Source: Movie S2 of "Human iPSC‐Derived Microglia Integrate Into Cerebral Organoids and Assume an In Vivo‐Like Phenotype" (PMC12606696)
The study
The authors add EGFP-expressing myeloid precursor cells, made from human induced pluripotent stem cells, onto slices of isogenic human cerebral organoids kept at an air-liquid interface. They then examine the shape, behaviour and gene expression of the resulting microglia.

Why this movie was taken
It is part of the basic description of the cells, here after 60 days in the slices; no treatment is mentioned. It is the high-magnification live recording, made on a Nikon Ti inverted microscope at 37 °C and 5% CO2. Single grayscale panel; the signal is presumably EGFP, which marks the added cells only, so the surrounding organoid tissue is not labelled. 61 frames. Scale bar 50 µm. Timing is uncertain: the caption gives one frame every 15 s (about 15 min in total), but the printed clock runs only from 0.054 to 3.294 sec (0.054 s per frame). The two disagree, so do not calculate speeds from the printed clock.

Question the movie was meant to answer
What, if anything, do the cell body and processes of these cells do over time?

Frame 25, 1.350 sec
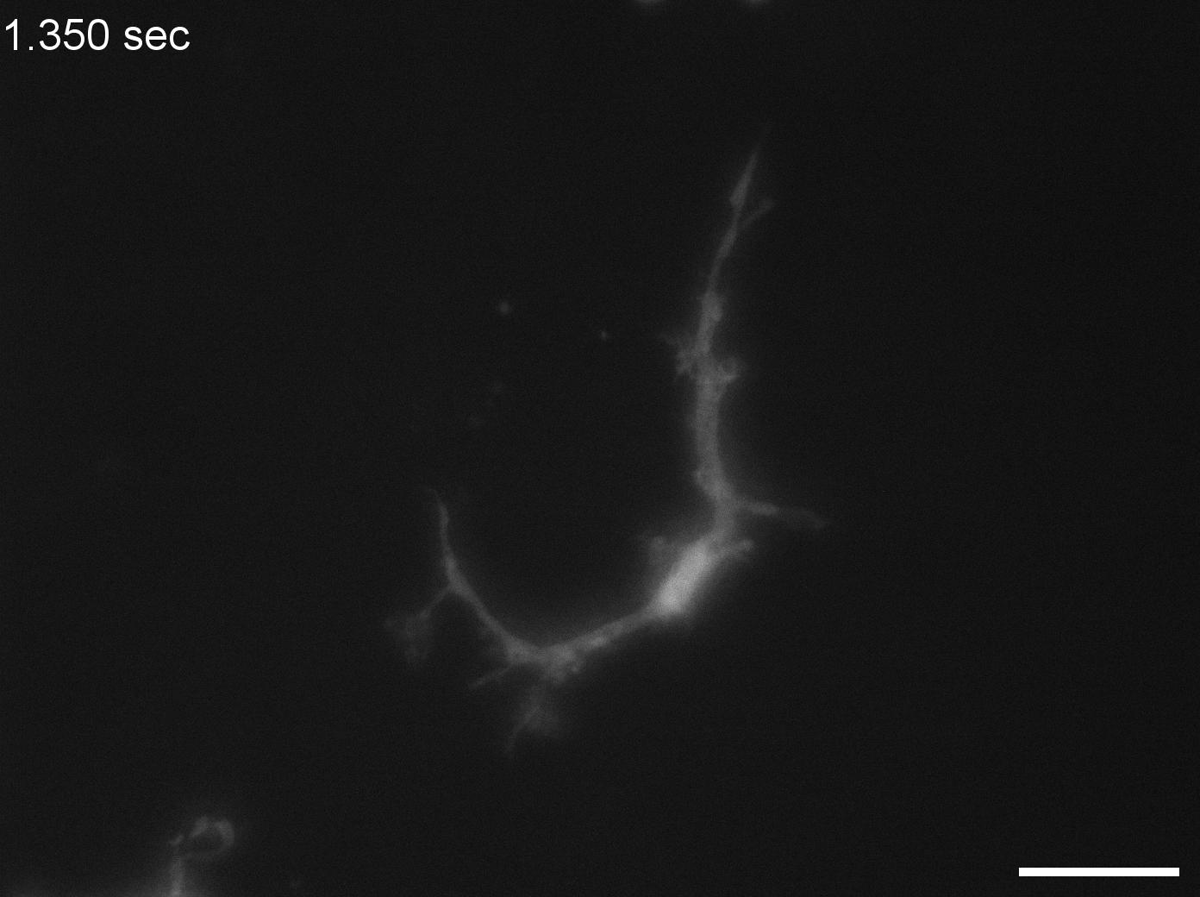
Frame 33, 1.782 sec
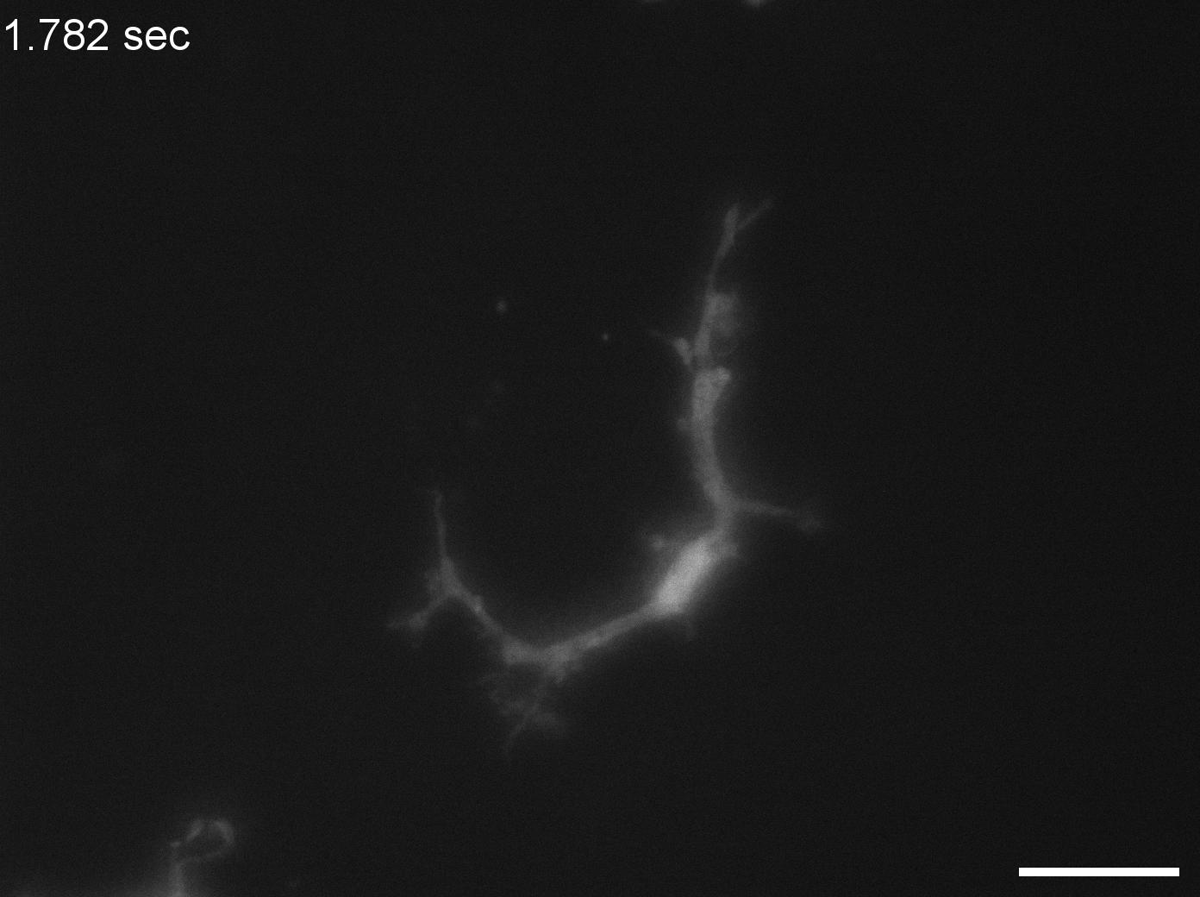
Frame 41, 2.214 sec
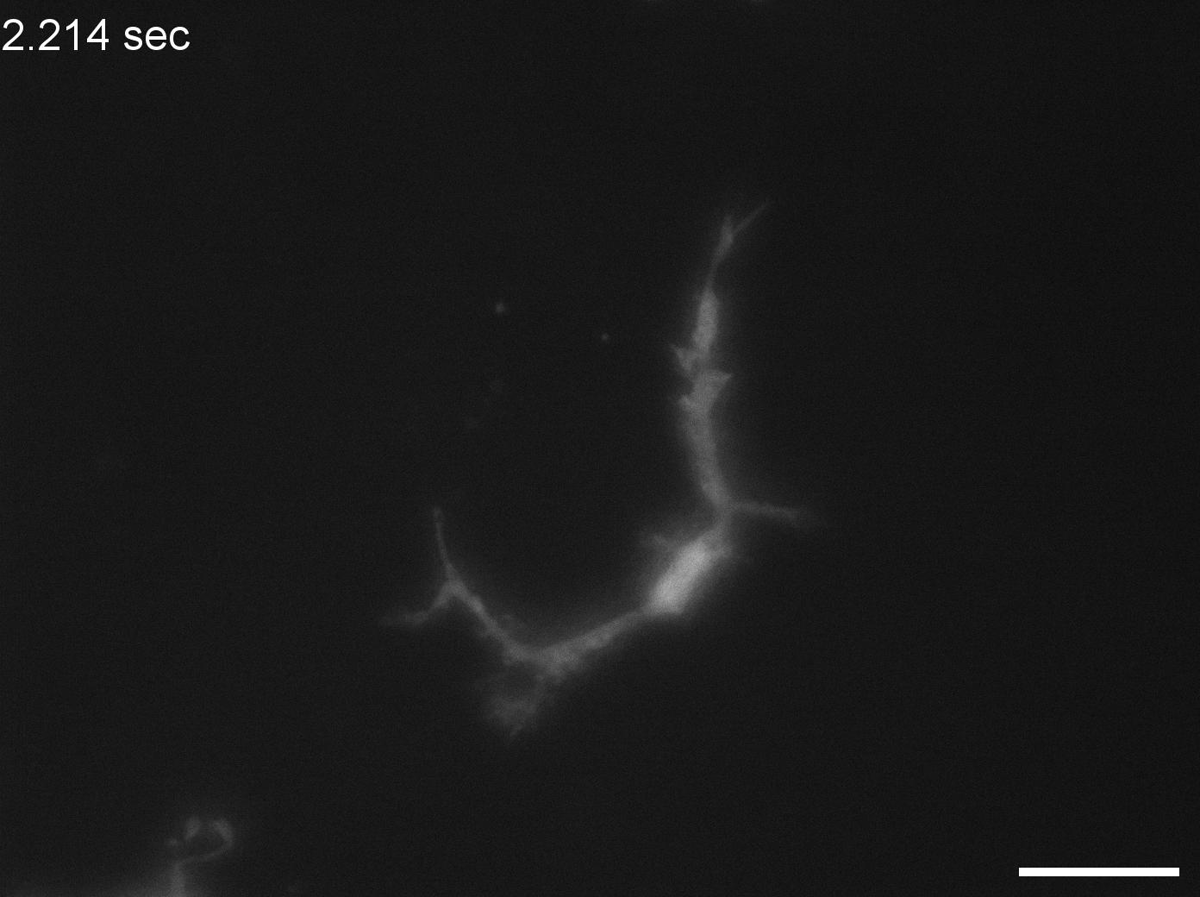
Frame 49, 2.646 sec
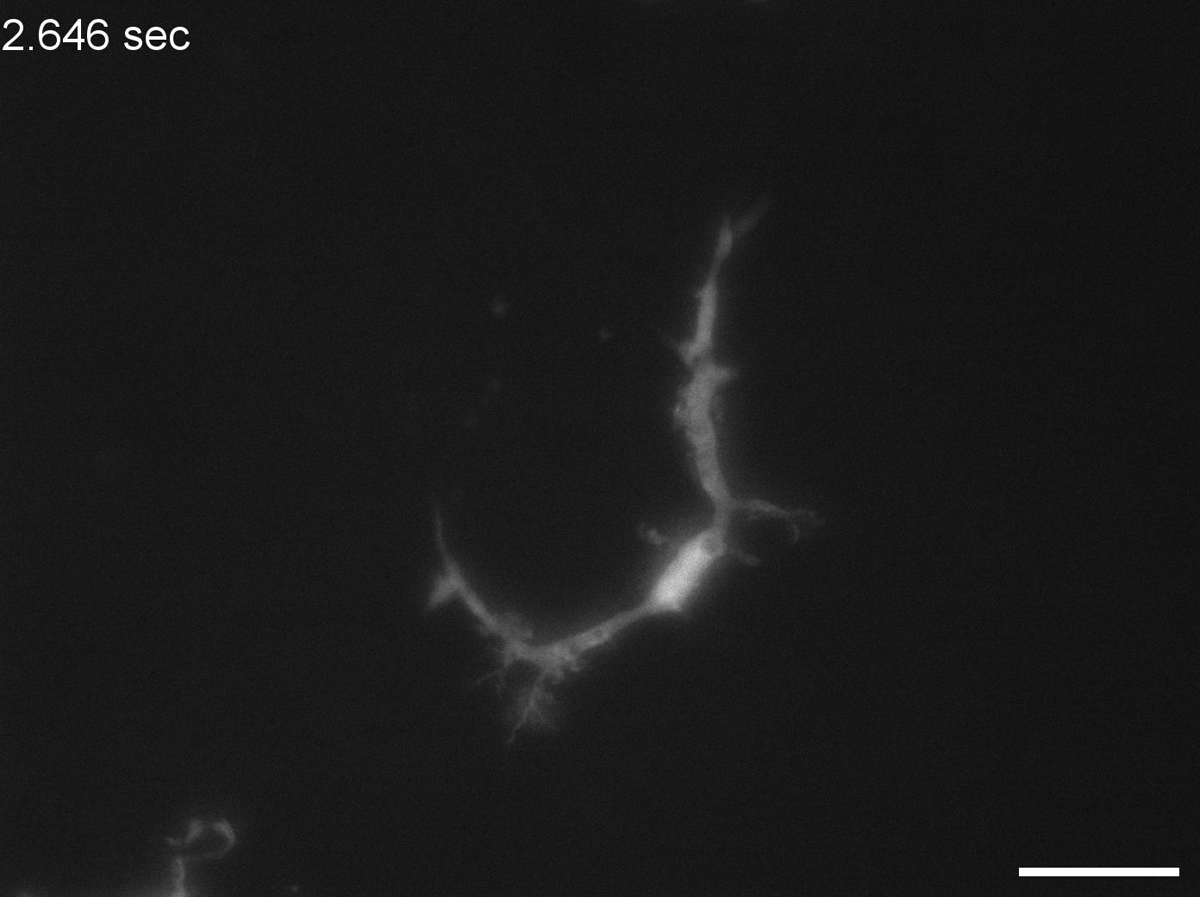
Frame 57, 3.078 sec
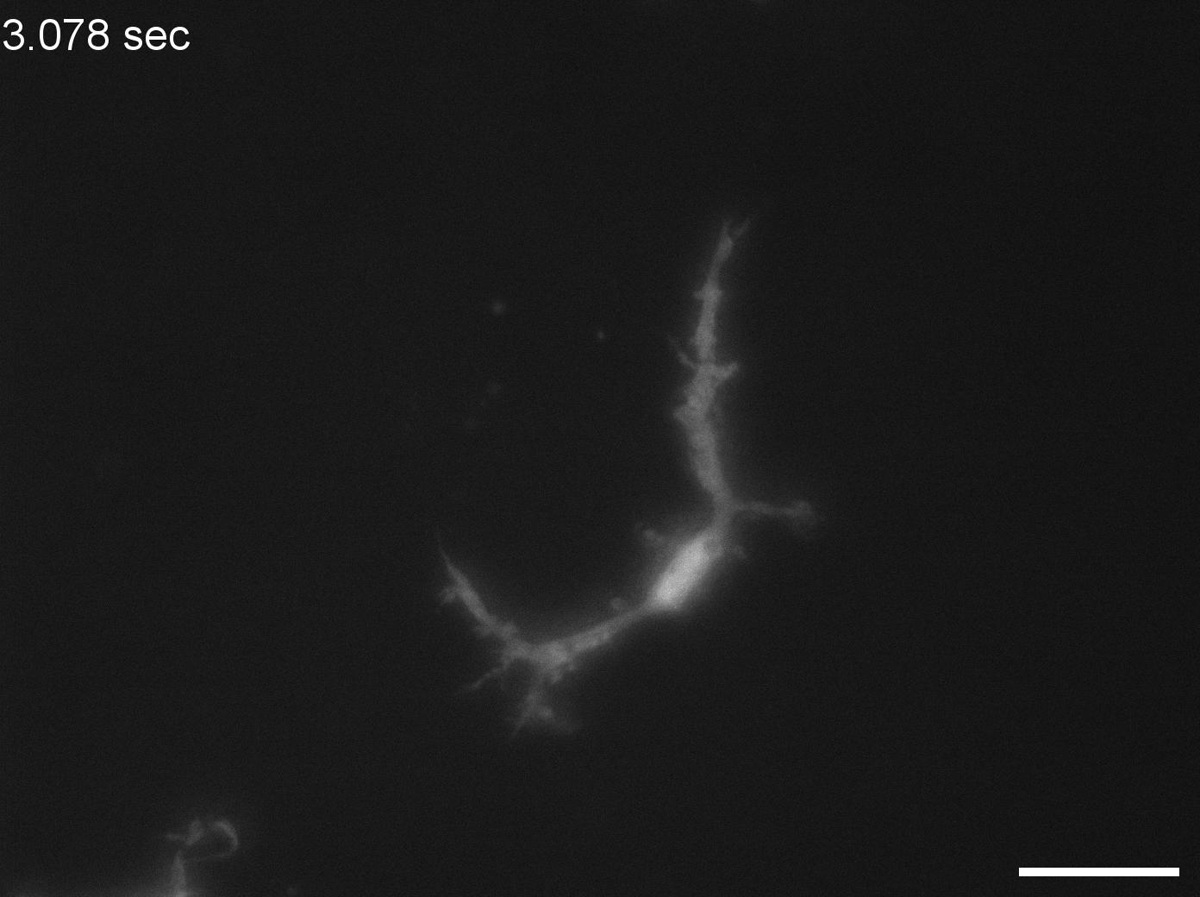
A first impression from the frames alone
The veil closes into a ring about 10 µm wide around an unlabelled centre, then opens again. Seen: the sheet takes on a dim-centred outline from about frame 38. After the focus shift (frames 43-45) a dark, rounded space lies between the trunk and curved arms of the veil, and by frames 47-49 it has become a branched stalk with fingers. The void is roughly the size of a small cell body. Inference: the process may briefly wrap and then release an unlabelled organoid cell or apoptotic body. Known: microglia can contact neighbouring somata and engulf corpses with process cups. Against this, branching fingers could enclose empty space in projection.

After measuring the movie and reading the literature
Microglial process briefly outlines a pre-existing dark gap
In one human microglial cell, a thin sheet from a branch swings around the open side of a dark gap about 10-12 µm wide, outlines it for about 20 frames and withdraws, while the gap itself was there before and stays afterwards; whether anything sits in the gap is untested.

What the gap contains could not be tested: only the added microglia glow, and there is no depth series. What can be checked is the outline, and it is real but leaky, in one event in one cell.

The lower branch of this cell bears a dark bay bounded by the trunk, a short left spur and a long stalk. It is visible in the first frame and the last. What changes is its open lower-left side. Between frames 29 and 31 a faint veil appears there, fades at 35-37, becomes a bright arc at 43-45, thins to a filament by 51 and is essentially gone by 55. Allowing gaps to be bridged, the bay is enclosed in 15 of 24 frames from 30 to 53 and in 1 of 37 other frames, at 10.4-12.3 µm in those 15. With a tighter bridge it is almost never enclosed, so this is an incomplete outline, not a proven closed ring. The first reader placed the onset several frames late and the opening a few frames early. If the caption's 15 s interval holds, the outline lasts about five minutes.

Focus does not create it. Sharpness drifts down, jumps at 43 and dips at 44, which exaggerates the ring, but onset and opening fall outside the jump. Cell and debris drift together.

Is something inside? For: two successive rims follow a similar curve, sharp signal hardly ever crosses an 8 µm core, and stained slices at 10 days are packed with nuclei. Against: trunk and stalk are nearly static and would keep a bay open unaided; haze over the centre rises at 33-40 while an inner-side control does not; the darkest point wanders by about 5 µm; and the left side narrows late. These leave surveillance of a neighbouring cell and chance projection about equally likely, with the former slightly ahead. Nothing is seen captured, moved or let go, so 'wrap and release' is not shown. Aborted engulfment is less likely: the gap precedes and outlasts the ring and is wider than phagosomes reported for human microglia.

Similar pockets and tip rings appear by eye in the 10-day confocal movie, but I could not quantify them.

The passages of the source paper I read report only constant process motion around a stationary soma, and no figure or supplement shows this event. Reversible cups and soma contacts by microglia are established. The nearest, PMC13250125, shows human microglia aborting cups on verified dying neurons. What remains here is at most another setting, with the target unknown. A membrane or nuclear dye on the organoid cells with z-stacks would decide.

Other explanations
1. Projection of a moving veil and static branches over a crotch with no special object: about 0.42. For: bay present from frame 1, haze over the centre, wandering minimum and leaky outline. Against: two successive rims of similar curvature and an uncrossed core.
2. Attempted then aborted engulfment of a dead cell or apoptotic body: about 0.1. For: such cups are common (PMC9674339, PMC13250125). Against: the gap is there before and after, is not carried to the soma, and is 10-12 µm against ~5 µm phagosomes; no death marker.
3. Focus artefact alone: about 0.03. For: focus drift and jump at 42-45. Against: onset at 30-31 and opening after 51-53 lie outside the jump.
4. Vacuole inside the process: about 0.02. Against: the gap is an open bay outside the process in the frames before and after the ring.

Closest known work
Nearest: PMC13250125 (opened by passages). Human iPSC microglia-like cells in zebrafish extend branches, form cups that close into ~5 µm phagosomes or abort. Same: human cells, branch-tip closure that reverses. Differs: verified apoptotic targets, zebrafish host; here a larger, lasting gap with unknown content.
PMC9674339 (opened by passages): zebrafish microglia start about 10 cups per hour, 40% abort, recognisable from membrane label alone. Differs: targets shown independently, 3D imaging.
PMC12782555 (opened by passages): mouse reactive microglia reversibly envelop neuron somas; it cites transient process-to-soma contacts as the main healthy surveillance mode. Differs: migrating cell bodies, prion disease.
PMC12268546 and PMC11718079 (microglia in organoids): listings only, not opened.
Left as new: at most the organoid-slice setting, n = 1, target unidentified.

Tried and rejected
Circle fitting: 12-18 µm diameters biased by open rims; not used as size. Wide-filter occupancy map: dark halos beside the trunk; replaced by a narrower filter. Ring closure with 4-px gap closing: came out against tight closure. Darkest-point tracking: wanders and hits the window edge, so does not support a fixed centre. S1 hole detection: dominated by the clock and by gaps within and between cells; S1 pocket tracking: jumped to window corners; both discarded. The first reader's test (constant size and position) is only partly met and cannot decide, since static branches bound the gap.

